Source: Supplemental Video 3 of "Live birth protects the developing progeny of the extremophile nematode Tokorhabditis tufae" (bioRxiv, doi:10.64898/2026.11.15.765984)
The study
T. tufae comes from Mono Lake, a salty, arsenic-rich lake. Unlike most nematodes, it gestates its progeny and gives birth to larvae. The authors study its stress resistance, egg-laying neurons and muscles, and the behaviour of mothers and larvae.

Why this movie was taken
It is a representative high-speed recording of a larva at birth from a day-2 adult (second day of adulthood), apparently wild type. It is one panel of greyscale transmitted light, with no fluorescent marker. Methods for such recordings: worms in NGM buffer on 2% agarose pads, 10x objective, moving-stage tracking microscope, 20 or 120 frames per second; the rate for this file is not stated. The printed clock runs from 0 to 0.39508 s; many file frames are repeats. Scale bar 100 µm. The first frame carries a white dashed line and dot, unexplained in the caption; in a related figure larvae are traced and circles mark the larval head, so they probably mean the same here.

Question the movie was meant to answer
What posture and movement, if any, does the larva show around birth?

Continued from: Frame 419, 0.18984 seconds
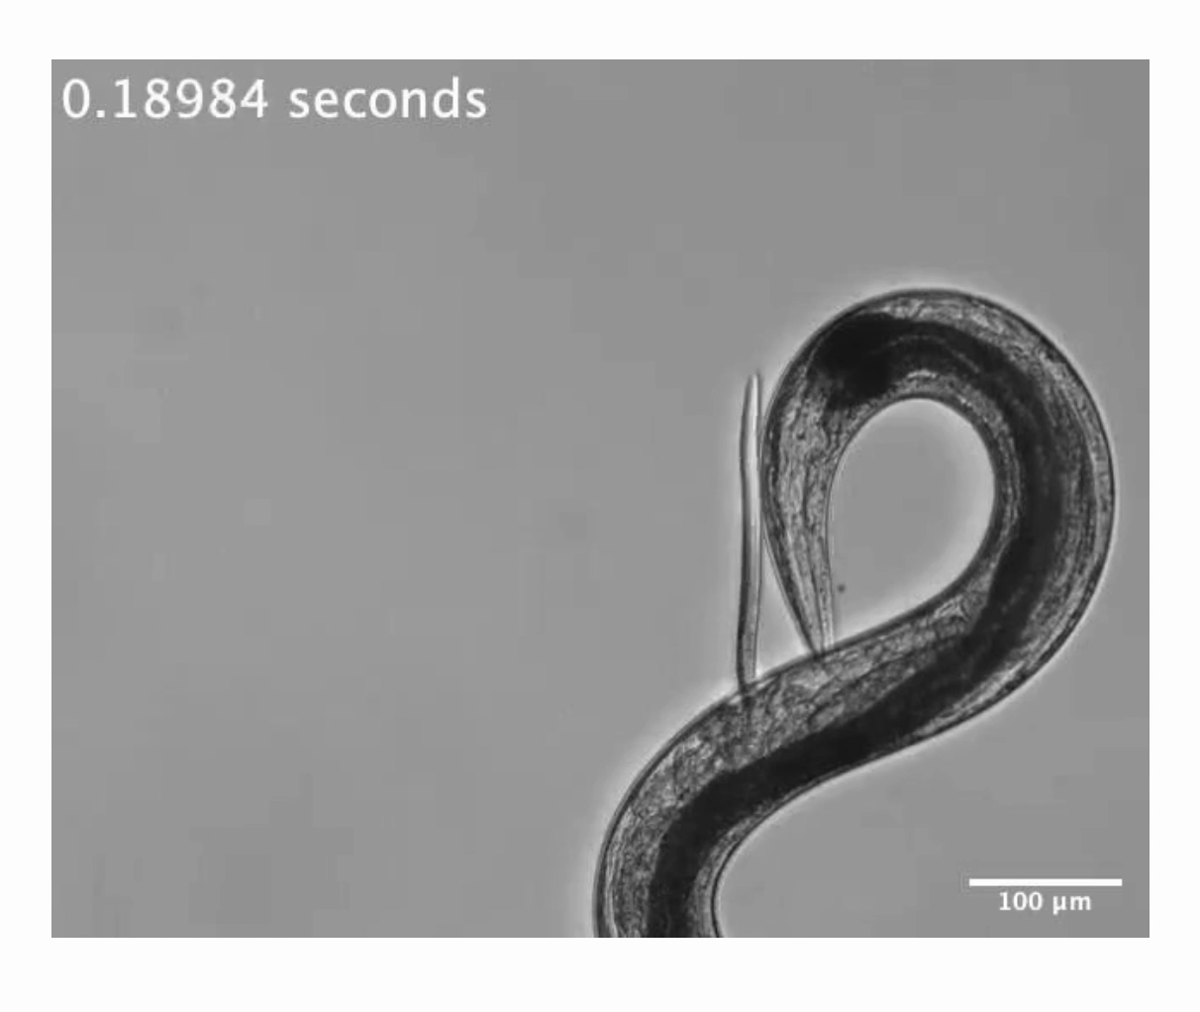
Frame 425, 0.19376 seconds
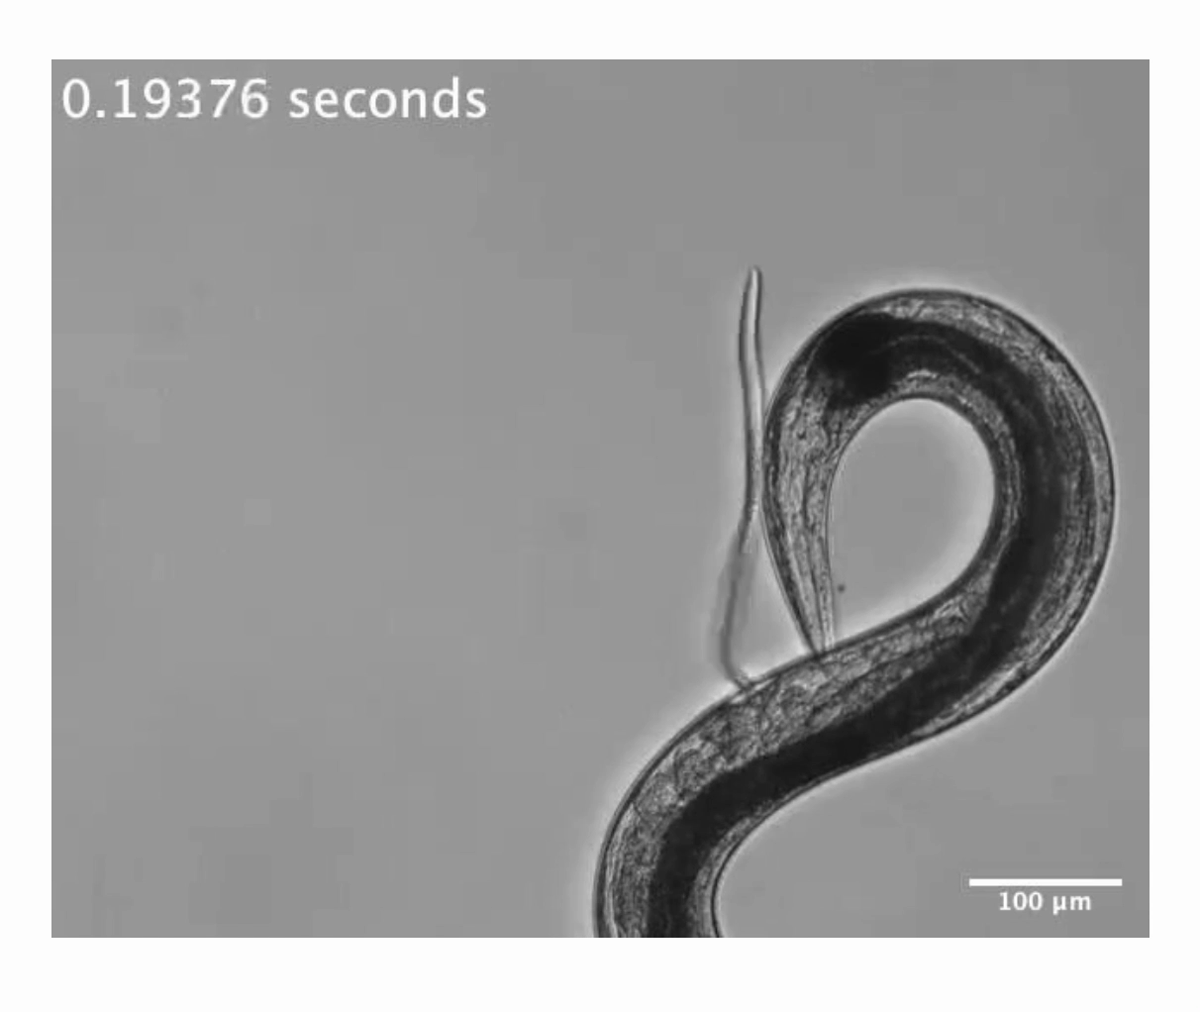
The larva shoots almost clear of the uterus, leaving only its thin trailing end to reach back to the vulva, where its tip may still be held. About 280 µm lies outside, so the traced length of roughly 230 µm was too short. The leading end jumps about 65-70 µm in one 8 ms step, roughly 8 mm/s and the fastest so far. The dark line of larval body just inside the vulva disappears, while the mother's loop and girth stay fixed. Pressure acting on a thin, tapering tail that no longer plugs the opening could explain this final spurt; so could release of a bent body that had been held at the vulva.

The larva is no longer straight: its rear bows away from the mother's loop and hooks back to the vulva, with a weaker opposite bend in front. The rear is blurred while the front stays sharp, suggesting sideways tail motion, though defocus is possible. Elastic recoil, buckling or a first muscular bend could each produce this shape; later exposures must show whether the bend travels.

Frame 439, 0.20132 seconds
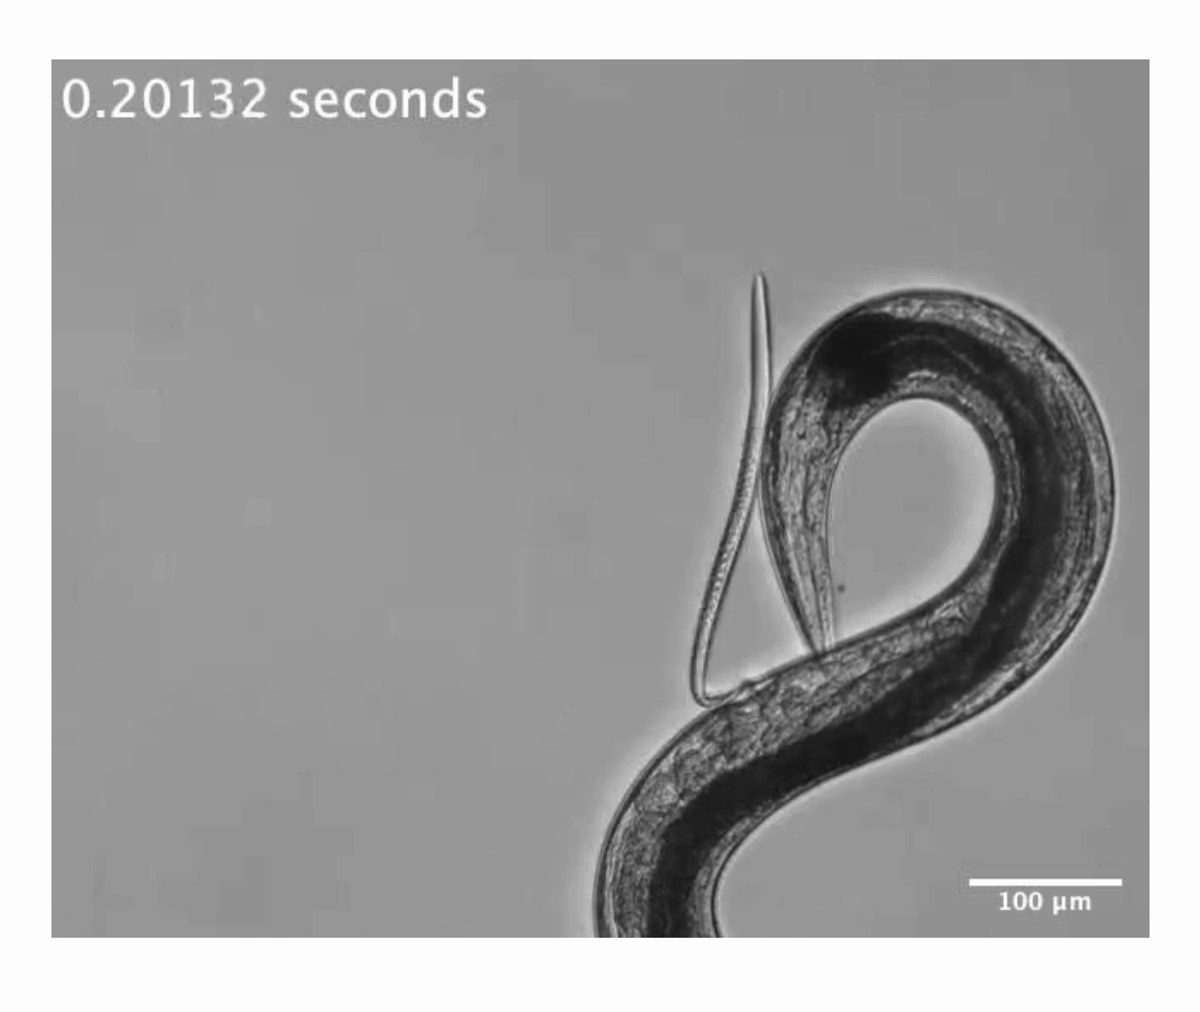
More of the larva's thin tail has come out, and the larva pivots rather than moving forward. In a single step between exposures, the visible body grows from about 280 to roughly 315 µm, with the slender tail now folded sharply back along the mother's cuticle to the vulva. The tail tip may still be held between the vulval lips.

The head end hardly advances, so the fast forward phase has stopped, probably braked by drag and contact with the mother. The rear swings about 20 µm away from her while the head tilts slightly toward her, as if the body were levering against her loop. The weak front bend flattens too, so no bend is seen travelling. Late tail exit buckling a flexible tip explains this passively, though an active tail flexion cannot be excluded. The rear is now sharp, suggesting it has slowed or returned to focus. The mother's posture and girth are unchanged.

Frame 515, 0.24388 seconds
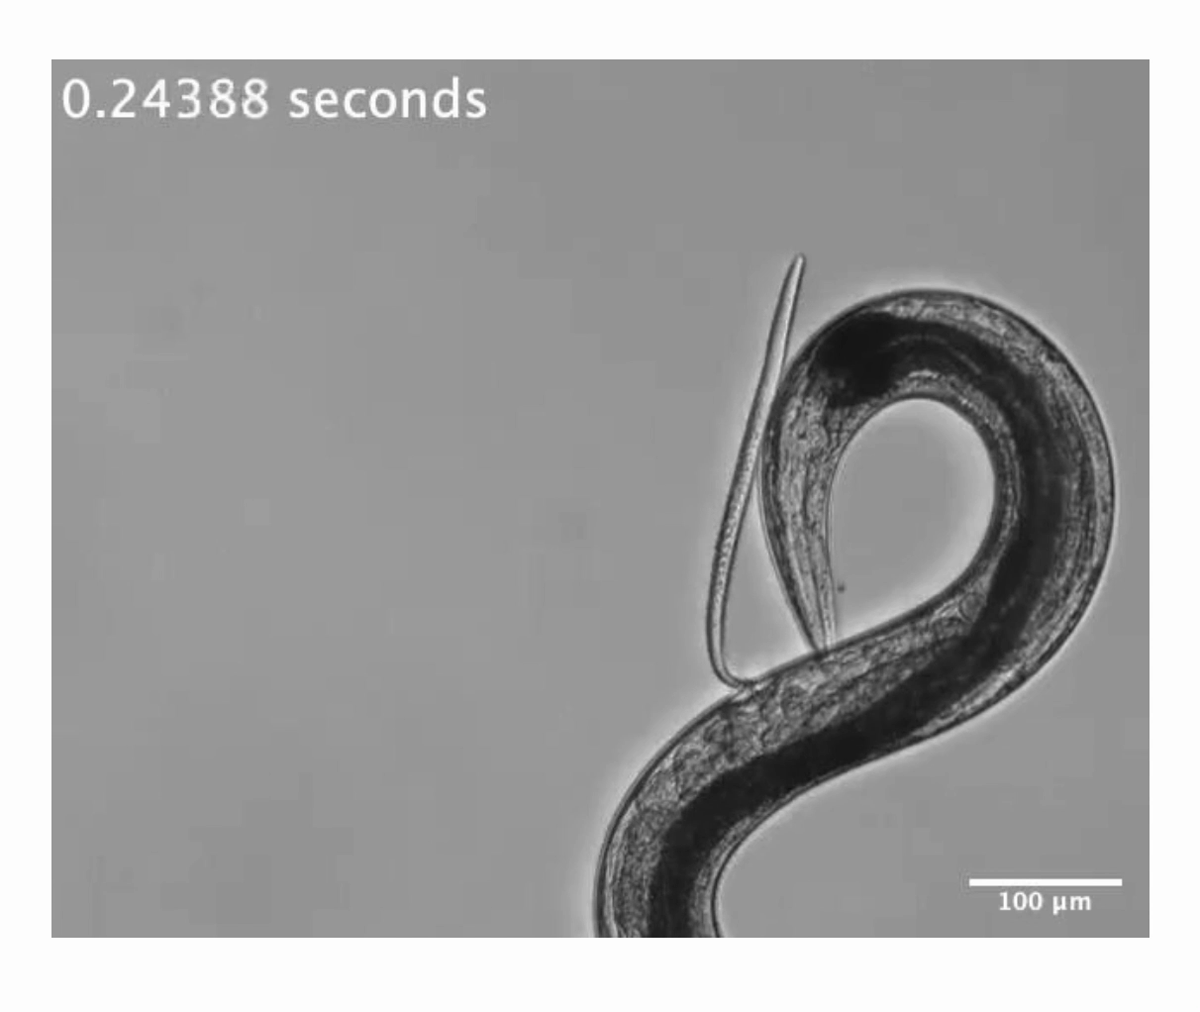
The larva unfolds against the mother with little further exit. Its front bend flattens and its tail hook opens from a sharp fold into a rounded curve. The tail still meets the mother at the vulva, and its visible length stays near 300-315 µm, so its tip may still be held there or lie against her cuticle.

The head swings about 30 µm toward and beyond her loop in 43 ms (0.7 mm/s), some tenfold slower than the final spurt. It moves fastest from about 209 to 223 ms, then slows as the rear draws back toward her and the body edges forward. This decelerating unfolding fits an elastic body relaxing against fluid drag, with the folded tail pushing off the mother. A weak larval muscle contraction could add to it, but no bend travels and no stroke reverses. The mother's posture remains fixed, so her body-wall muscles are probably not steering the larva.

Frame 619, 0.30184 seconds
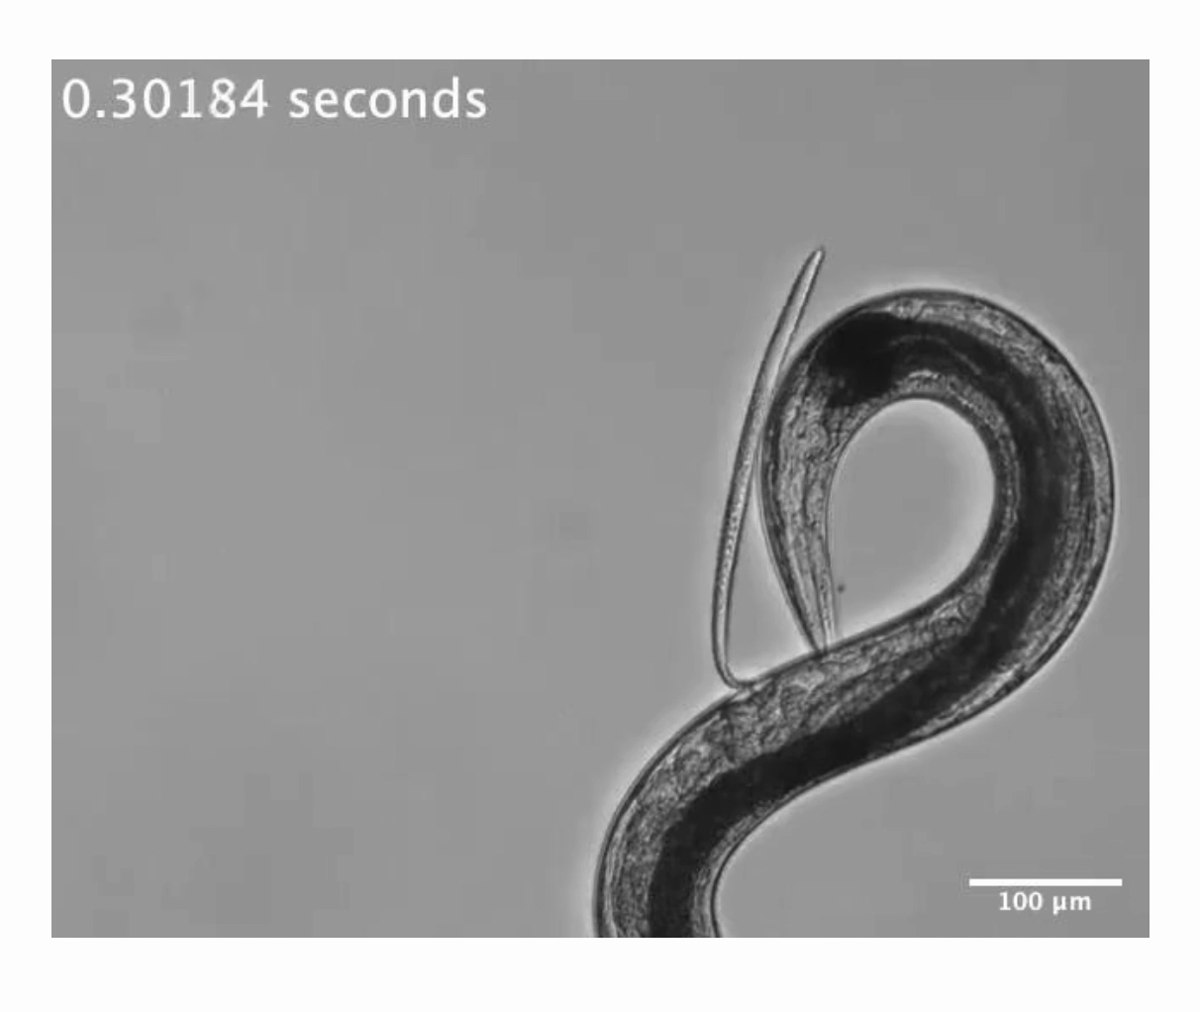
The larva has probably begun to bend by its own muscle. Its unfolding first nearly dies out: from 244 to about 275 ms the head drifts only some 3 µm, about 0.1 mm/s, as expected when elastic recoil is spent against drag. The head then moves again, about 4 µm in each of the next three exposures, gaining roughly 12 µm toward and over the mother's loop by 302 ms, near 0.5 mm/s. The front, which had been almost straight, now curves toward her.

Passive relaxation should keep slowing and straightening, so renewed, faster bending favours contraction of body-wall muscle on the side facing her. The tail hook changes little, which makes a push from the tail a weaker explanation, though slipping at the contact with her cuticle could still release some motion. The bend has not yet travelled or reversed, so this is not established swimming. The mother stays still, and the larva's tail still meets the vulva.

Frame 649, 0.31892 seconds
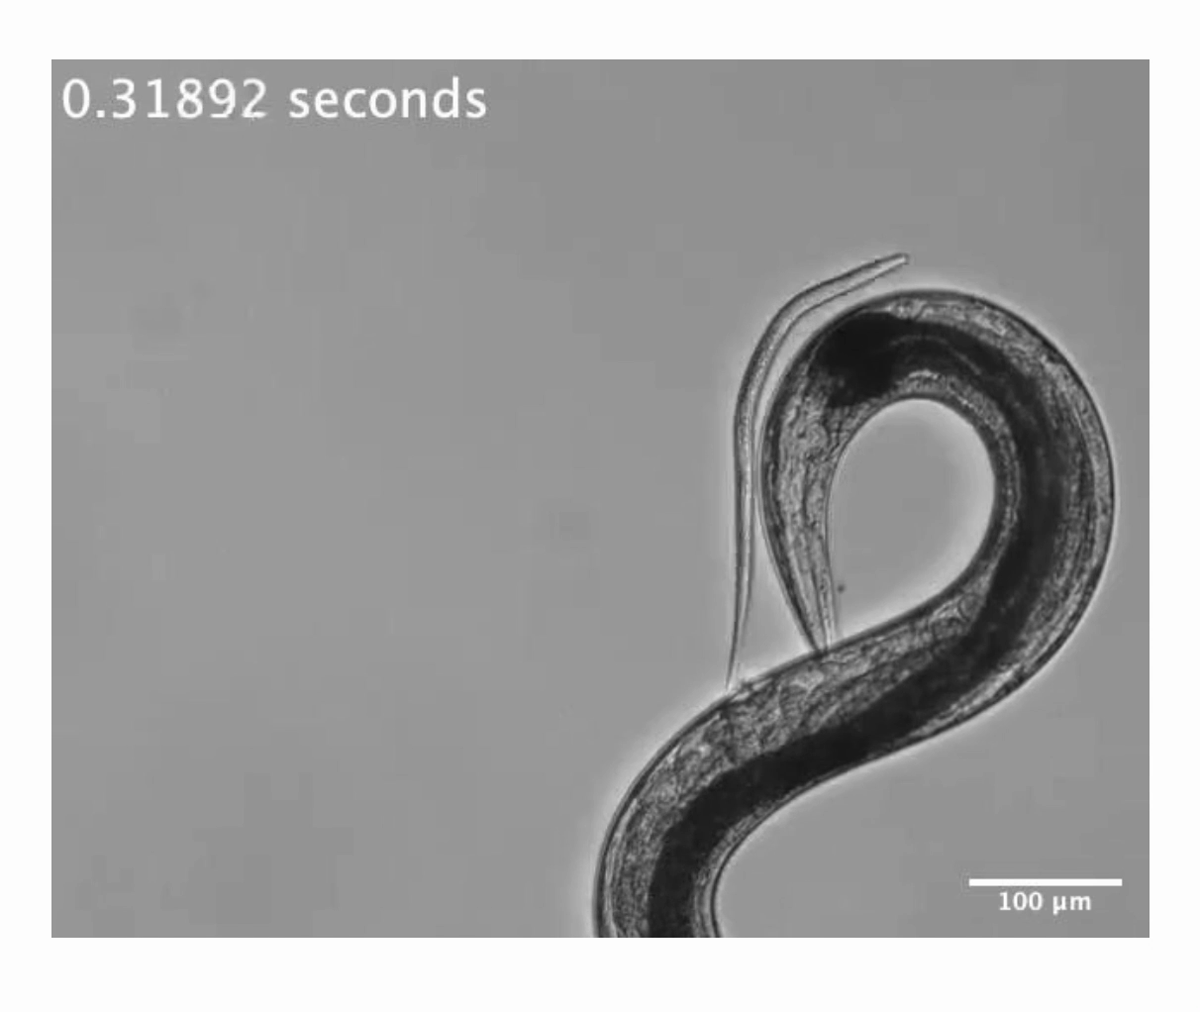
The larva is now bending strongly, probably with its own body-wall muscle, and as it does so more of its tail comes free. Over three successive exposures the head sweeps roughly 10, 30 and 20 µm around the mother's loop, peaking near 3 mm/s. The weak curve of the previous note becomes a sharp bend in the front third. Elastic recoil had nearly died out, so renewed, much faster curvature needs another energy source. Muscle is the likeliest, although release of a bent tail held at the vulva could add stored elastic energy to the fastest step.

The tail hook straightens during that same fast step, leaving a fine tip just touching the vulva or the cuticle beside it, and visible length grows from about 300 to 335 µm. The larva is probably pulling its tail out, though a last maternal push cannot be excluded. The bend stays nearly fixed beside the mother while the body slides forward through it, and a shallow opposite curve appears behind. This suggests the start of a head-to-tail wave, but no stroke has reversed. The mother remains still.

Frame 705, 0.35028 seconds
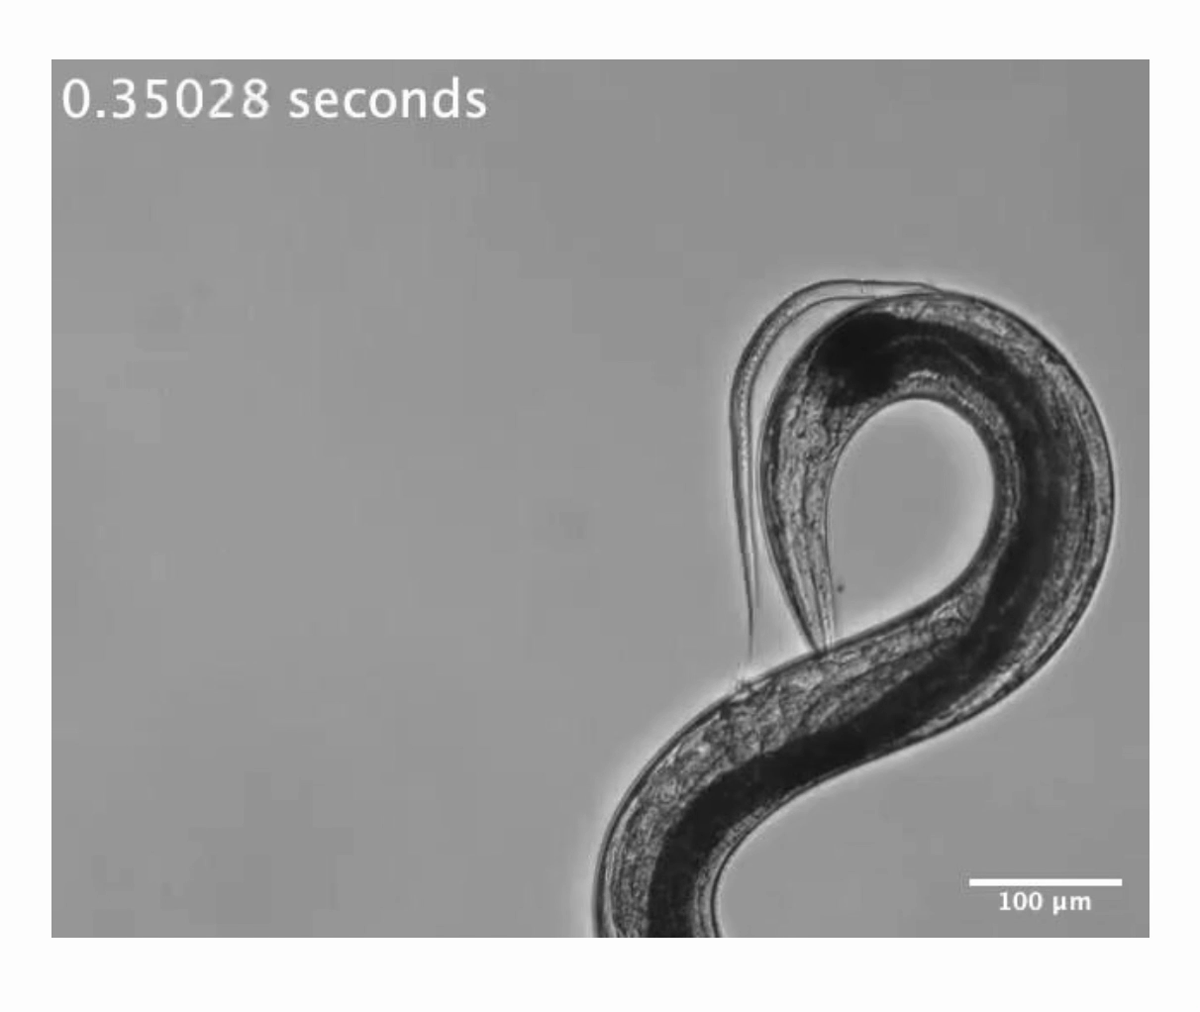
The larva now comes clear of the mother, probably by its own bending: its tail tip leaves the vulva between about 335 and 345 ms, leaving a gap of roughly 15-20 µm. An invisibly fine thread could still connect them, but the tail's steady withdrawal while the body keeps curling fits the larva pulling free better than a last maternal push. The mother remains still. The exposed length, about 345 µm, matches the 336-361 µm reported for *T. tufae* dauers, a third larval stage (PMC8363662), so the whole body is probably visible.

The head moves about 10 µm per exposure, near 1.2 mm/s, slower than its earlier peak, until it meets or overlaps her edge. The sharp front bend broadens into a rounded arc and shifts tailward along the larval body, from roughly 90 to 120 µm behind the head, as the body advances through it. A head-to-tail muscle wave would do this. Her loop may guide the shape, though a gap separates them along the arc. No opposite stroke has followed, so sustained swimming is unproven.

